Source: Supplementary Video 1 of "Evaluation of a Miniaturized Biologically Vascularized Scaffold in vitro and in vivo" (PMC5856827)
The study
The authors take a segment of rat jejunum with its feeding artery and draining vein, remove the rat cells, reseed the remaining vessel channels with human microvascular endothelial cells from skin, mature the construct in a perfusion bioreactor, and test it in vitro and after implantation into rats.

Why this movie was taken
It belongs to the in vitro perfusion tests of the reseeded scaffold (up to 14 days of culture). FITC-coupled albumin (66 kDa) dissolved in blood is infused through the arterial pedicle and filmed in real time by intravital fluorescence microscopy. Single greyscale view of vessels in the gut wall; the text says an arteriole and an adjacent venule are in view, but no labels mark which is which. Bright signal is taken to be the FITC-albumin tracer; the cells themselves carry no stated label here. No clock or scale bar is visible in the two frames seen; frame interval, time of infusion and exact culture day are not given.

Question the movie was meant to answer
Where does the infused tracer go over time, in which direction does it move in each vessel, and does it stay inside the vessels?

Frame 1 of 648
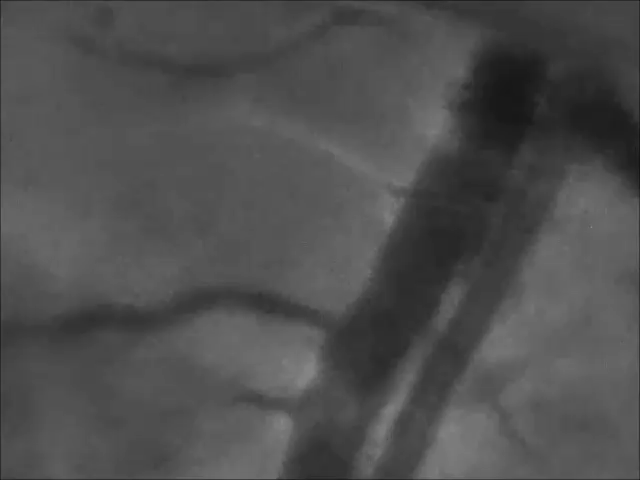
The system is a gut-wall vascular bed stripped of its rat cells and partly rebuilt. The collagen-rich jejunal matrix keeps the original branching channels, and human skin microvascular endothelial cells have been seeded to line them again. In a normal intestinal wall, arterioles deliver blood to capillaries, and venules running alongside collect it. A continuous endothelium keeps most albumin in the lumen, whereas bare matrix would let it seep out. Infusing FITC-albumin through the artery therefore tests two things: whether the channels still connect artery to vein, and whether the new lining retains a 66 kDa protein.

At this moment the tracer has not visibly arrived. Two vessels run side by side as dark columns against a brighter wall, probably because they hold blood, whose haemoglobin absorbs light, with little or no FITC-albumin. The wider vessel, joined by slender side branches, is probably the venule, and its narrower partner the arteriole; order of filling should test this. The strip of tissue between them and the surrounding wall already glow faintly, probably from matrix autofluorescence, so this glow is the baseline for judging leakage. A single frame cannot show whether blood is moving, or in which direction.

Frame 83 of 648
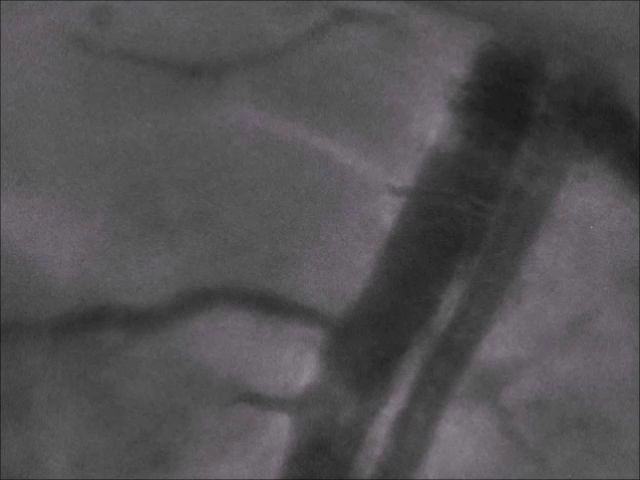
The vascular bed is still in its pre-tracer state: both large vessels and their side branches stay as dark as before, and neither the wall nor the strip between the vessels brightens beyond a slight overall shift that comes with the change in image quality after the first frame. FITC-albumin has therefore not reached this segment in detectable amounts, probably because it is still travelling through the arterial pedicle. The vessels hold their calibre, with no visible pulsing or constriction. Whether the blood is moving cannot be judged, since evenly dark columns would look the same flowing or stagnant.

The clearer view shows a very thin dark branch crossing the wider vessel from the direction of its narrower partner. Just beyond the crossing the dark line gives way to a pale streak on the same course, so the channel probably continues there with few or no red cells in it. If it arises from the narrower vessel, it is probably a small feeding branch, which would fit that vessel being the arteriole. The steady glow so far gives a stable baseline, but says nothing yet about how well the endothelium retains albumin.

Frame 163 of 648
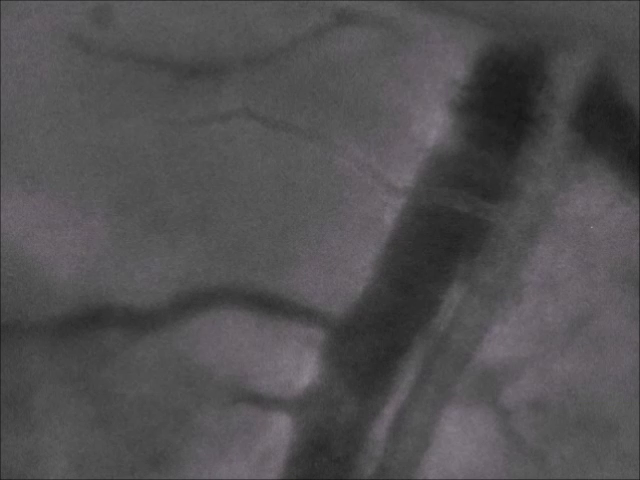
FITC-albumin is now probably entering the narrower vessel, which supports reading that vessel as the arteriole. Its lumen starts to brighten at about frame 147, most strongly at the end where it passes the dark out-of-focus vessel, while the opposite end follows only a few frames later. Flow therefore probably runs in that direction, although so short a lag is weak evidence. The lumen is still no brighter than the wall, so thinner, less absorbing blood could contribute.

The thin branch crossing the wider vessel also lightens, suggesting that the arteriole feeds it. Farther out, the pale streak gives way within a few frames to a thin dark line that follows and extends its course. This happens just after the arteriole starts to brighten, so the arriving blood is probably pushing red cells ahead of the tracer into a channel that was empty or poor in red cells.

The wider vessel and its tributaries stay dark, as expected of a venule awaiting return flow. No halo surrounds the arteriole, but it is too early to judge retention.

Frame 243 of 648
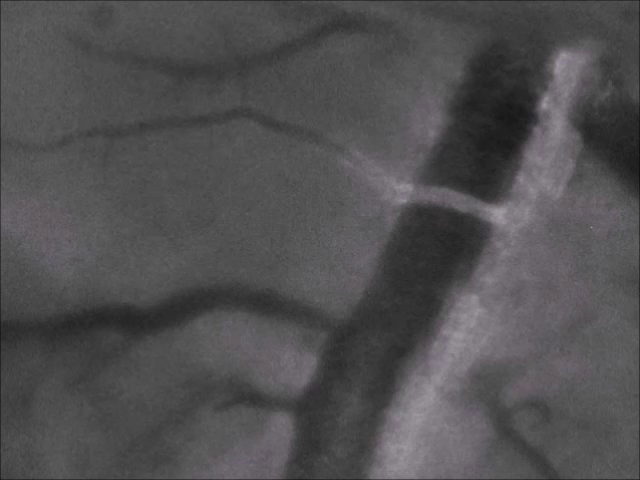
FITC-albumin is now clearly filling the narrower vessel, which confirms that it is the arteriole. Its lumen rises from wall brightness to well above it along nearly the whole visible length together, and the far end becomes as bright as the inlet end, so this stage adds little evidence about flow direction. The rise is gradual, probably because tracer mixes with blood already in the pedicle. A dimmer stretch just past the side branch may lie deeper or behind tissue.

The side branch brightens first at its arteriolar junction, then across the wider vessel, so the arteriole feeds it. Beyond that crossing it stays mostly dark, but the dark line thickens and lengthens to the edge of view, and a looped branch on the arteriole's other side also darkens. Red cells are probably being driven into poorly filled channels ahead of the tracer.

Venous return is just beginning. The wider vessel and its large tributary first become slightly darker, probably as unlabelled, red-cell-rich blood reaches them. From about frame 235, some 90 frames after the arteriole began to brighten, midstream of the wider vessel lightens faintly at the end farthest from the arteriole's inlet. That delay suits a venule fed through a connecting bed. The tributaries remain dark. No obvious halo spreads from the arteriole or its branch, though slow leakage cannot be excluded this early.

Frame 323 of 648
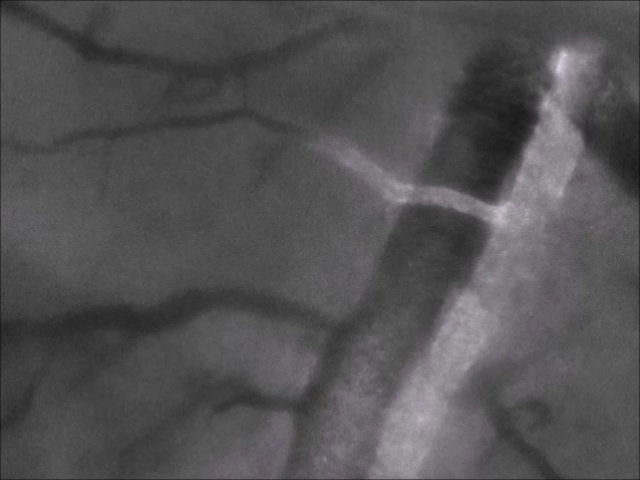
FITC-albumin is now plainly returning through the wider vessel, confirming it as the venule and showing that arterial and venous channels connect. The signal grows at the end farthest from the arteriole's inlet and spreads toward the crossing branch, and faint mottling in the labelled blood drifts the same way, so venous flow probably runs opposite to the arteriole's.

The brightening is strongest in midstream, while the margins stay dark, including beside the arteriole, which argues against stray arteriolar glow. The visible tributaries are still dark, so the tracer probably comes from beds outside the view with shorter transit, and unlabelled tributary blood may keep to the wall in laminar flow.

The arteriole brightens further, but tracer advances only slightly along its side branch. A vessel beyond and a fine link to that branch darken, probably as red cells enter. No clear halo spreads into the wall, so no gross leak is visible yet.

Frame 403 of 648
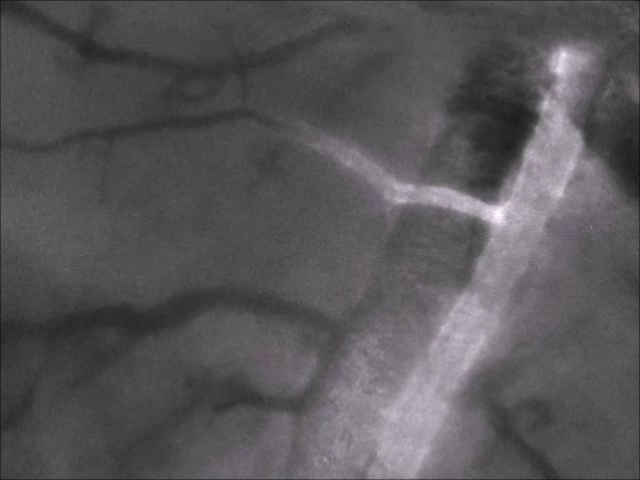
The venule is taking in more FITC-albumin, and the signal keeps spreading from its upstream end through the crossing branch and beyond, which strengthens the case for flow opposite to the arteriole's. Labelled blood now reaches the margin beside the arteriole near the upstream end, so the dark margin there was temporary. A dark strip persists on the opposite side, downstream of the still-unlabelled tributaries. This asymmetry favours laminar flow, with tributary blood hugging its own wall before it mixes. Past the crossing, the venule's side away from the arteriole lightens nearly as much as the stretch before it. The ragged dark patch that remains beside the arteriole there was already darker than the lumen before tracer arrived, so it is probably absorbing tissue or blood lying over the vessel.

The arteriole brightens modestly. Along its side branch tracer advances slowly toward the next fork, while the fine link and loop beyond darken only slightly more.

A small patch of wall beside the arteriole's inlet begins to glow. It gains at least as much as the lumen next to it, so scattered light, minor local leakage or a deeper vessel could each explain it. A faint streak also follows the venule's edge from the branch's bend, perhaps a tiny twig or slight perivascular signal. No broad halo spreads into the wall, so gross leakage is still not evident.

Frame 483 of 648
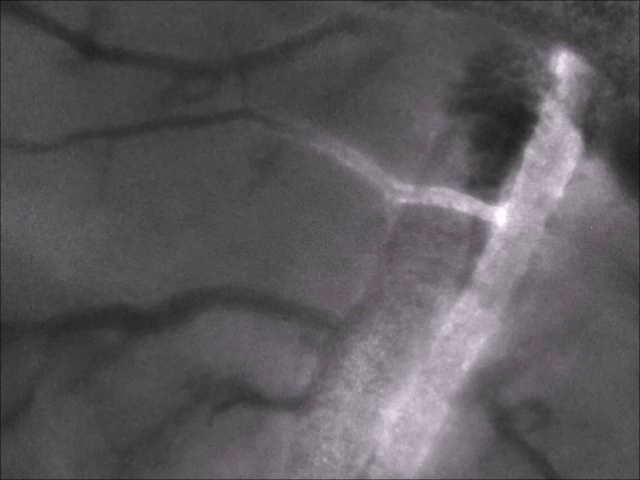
The venule keeps clearing unlabelled blood. FITC-albumin lightens the stretches just before and just beyond the branch crossing to about the same level. Mottling in the labelled blood now shows the flow itself: it drifts away from the inlet in the arteriole and in the opposite direction in the venule, so the pair carries blood in countercurrent. A narrow dark strip remains beside the arteriole near the crossing, either residual unlabelled blood or the gap between the vessels. On the opposite side, the tributaries stay dark, so they probably still deliver mostly unlabelled blood.

The arteriole gains only a little and is probably near a plateau. Its side branch stops gaining tracer at about frame 440, with the front still short of the fork. Where the branch crosses the venule, its edges become brighter than its core. Red cells in midstream with labelled plasma along the wall could explain this; such a cell-poor wall layer has been measured in rat arterioles (PMC3790673). The fine link and loop beyond the fork stay dark and hardly change, so blood that entered them is not being replaced by labelled blood.

The streak along the venule brightens slightly without widening. The wall patch beside the arteriole's inlet gains more than the lumen next to it, which favours tracer collecting there, by minor local leakage or in a deeper vessel, over scattered light alone.

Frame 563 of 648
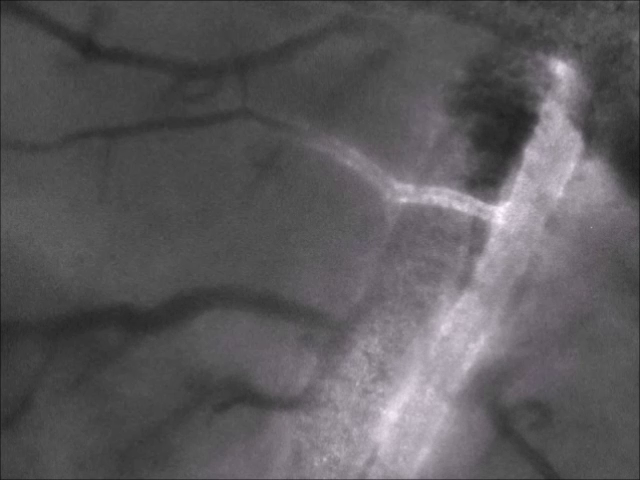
The arteriole is at a plateau of FITC-albumin. A small brighter pulse passes at about frames 475 to 507, after which the lumen settles back to nearly its earlier level, with a slight dip only toward the inlet and at the side-branch junction. Supply of labelled blood is therefore roughly steady, with brief fluctuations, and there is no sustained clearing. Drifting mottling again shows opposite flow in the two vessels, at a similar apparent rate of roughly one venular width every 30 frames. The side branch keeps pale edges around a duller core, and its front still stops short of the fork.

The fine link and loop beyond the fork remain steadily dark. The venule gains only a little more tracer, as expected of return flow lagging arterial supply, and its visible tributaries remain unlabelled.

Two places outside the arteriole's core keep brightening while the core does not: the wall patch beside the inlet and the boundary between arteriole and venule. Scattered light should follow the lumen, so tracer is probably collecting there. Minor leakage into the matrix, albumin held in the vessel walls or a slowly filling deeper vessel could each do this. The more distant wall stays unchanged, and no broad halo forms.

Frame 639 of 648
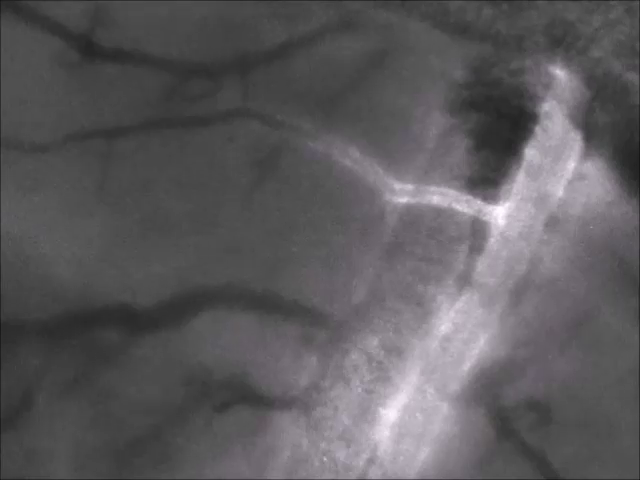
The arteriole still carries a steady load of FITC-albumin, with no general washout. Its core and margins hold their level along most of the visible length; dimming is confined to the extreme inlet end, where the dark tissue overlying it also shifts. The side branch keeps two pale edges around a duller core. This persistence fits labelled plasma at the wall around a red-cell-rich core, although albumin bound to the lining or held in bare matrix would look similar. The branch front stays short of the fork, so flow there is probably very slow or the tracer too diluted to see. The fine link and loop beyond remain as dark as before, as expected of unlabelled blood that is not being cleared.

The venule is near its plateau, with its visible tributaries still unlabelled, yet its mottling keeps drifting in the same direction, so the plateau reflects steady throughflow and not arrest.

The wall patch beside the arteriole's inlet and the boundary between the two vessels go on brightening while both lumens stay nearly flat, and the patch's glow grades farther into the wall. This is the strongest sign of local albumin accumulation outside the arteriolar lumen, though a deeper vessel or wall binding remains possible. The distant wall does not brighten. Over this recording, then, most of the visible albumin stays in or beside the vessels, with probable slow local leakage near the inlet.

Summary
The scaffold keeps the intestine's paired vessels: an arteriole brings infused blood in and a venule carries it away, while the reseeded endothelium should hold albumin in the lumen. The movie has no clock, so times are frame numbers. Through about frame 145 both vessels held dark, probably unlabelled blood. By frame 163 FITC-albumin was probably entering the narrower vessel, and by frame 243 it clearly filled this arteriole and the start of its side branch. Thin channels farther out darkened between about frames 155 and 323, probably as red cells were pushed into them, and then stayed dark. Tracer began returning in the venule at about frame 235 and spread through and beyond the crossing branch by about frame 440. From about frame 483 the arteriole was at a plateau, and the venule approached one by frame 639. Its visible tributaries never clearly filled, and the side branch's tracer front stopped short of its fork.

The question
The movie answers most of this. The order of filling is clear: arteriole and side branch first (from about 147), venule some 90 frames later, so arterial and venous channels connect, though the link lies out of view. Direction is best shown by mottling in the labelled blood, which drifts away from the inlet in the arteriole (clear from about 403) and the opposite way in the venule (from about 243, clearest late). Filling order agrees in the venule; in the arteriole it adds little, because the whole length fills almost together. Retention is only partly answered. No broad halo forms and the distant wall does not brighten, yet a wall patch beside the inlet keeps brightening from about frame 323 to the end while the arteriole is flat after 483. Slow local leakage is probable there, but a deeper vessel is not excluded, and the recording is short and uncalibrated.

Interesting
First, tracer stalls in the side branch before its fork from about frame 440, while dark channels continue beyond. Distal resistance may be high or outflow blocked, perhaps by packed red cells or incomplete re-endothelialization. I am fairly sure of the stall, unsure of the cause. Tracking labelled red cells, then staining the same branch for CD31 and fibrin, would test this.

Second, the venule fills while its visible tributaries stay dark (235 to 639). Tracer may return through shorter paths elsewhere, leaving this territory underperfused. The pattern is fairly certain, the shunting speculative. Wider-field transit mapping and microspheres too large for capillaries would test it.

Third, the wall patch beside the inlet and the boundary between the two vessels keep brightening after the arteriole's core levels off (483 to 639). This could be leakage into the matrix, albumin bound to endothelium or bare matrix, or slow filling of a deeper vessel. The rise is certain, the cause is not. A tracer-free flush, confocal sections and an unseeded scaffold would distinguish them.

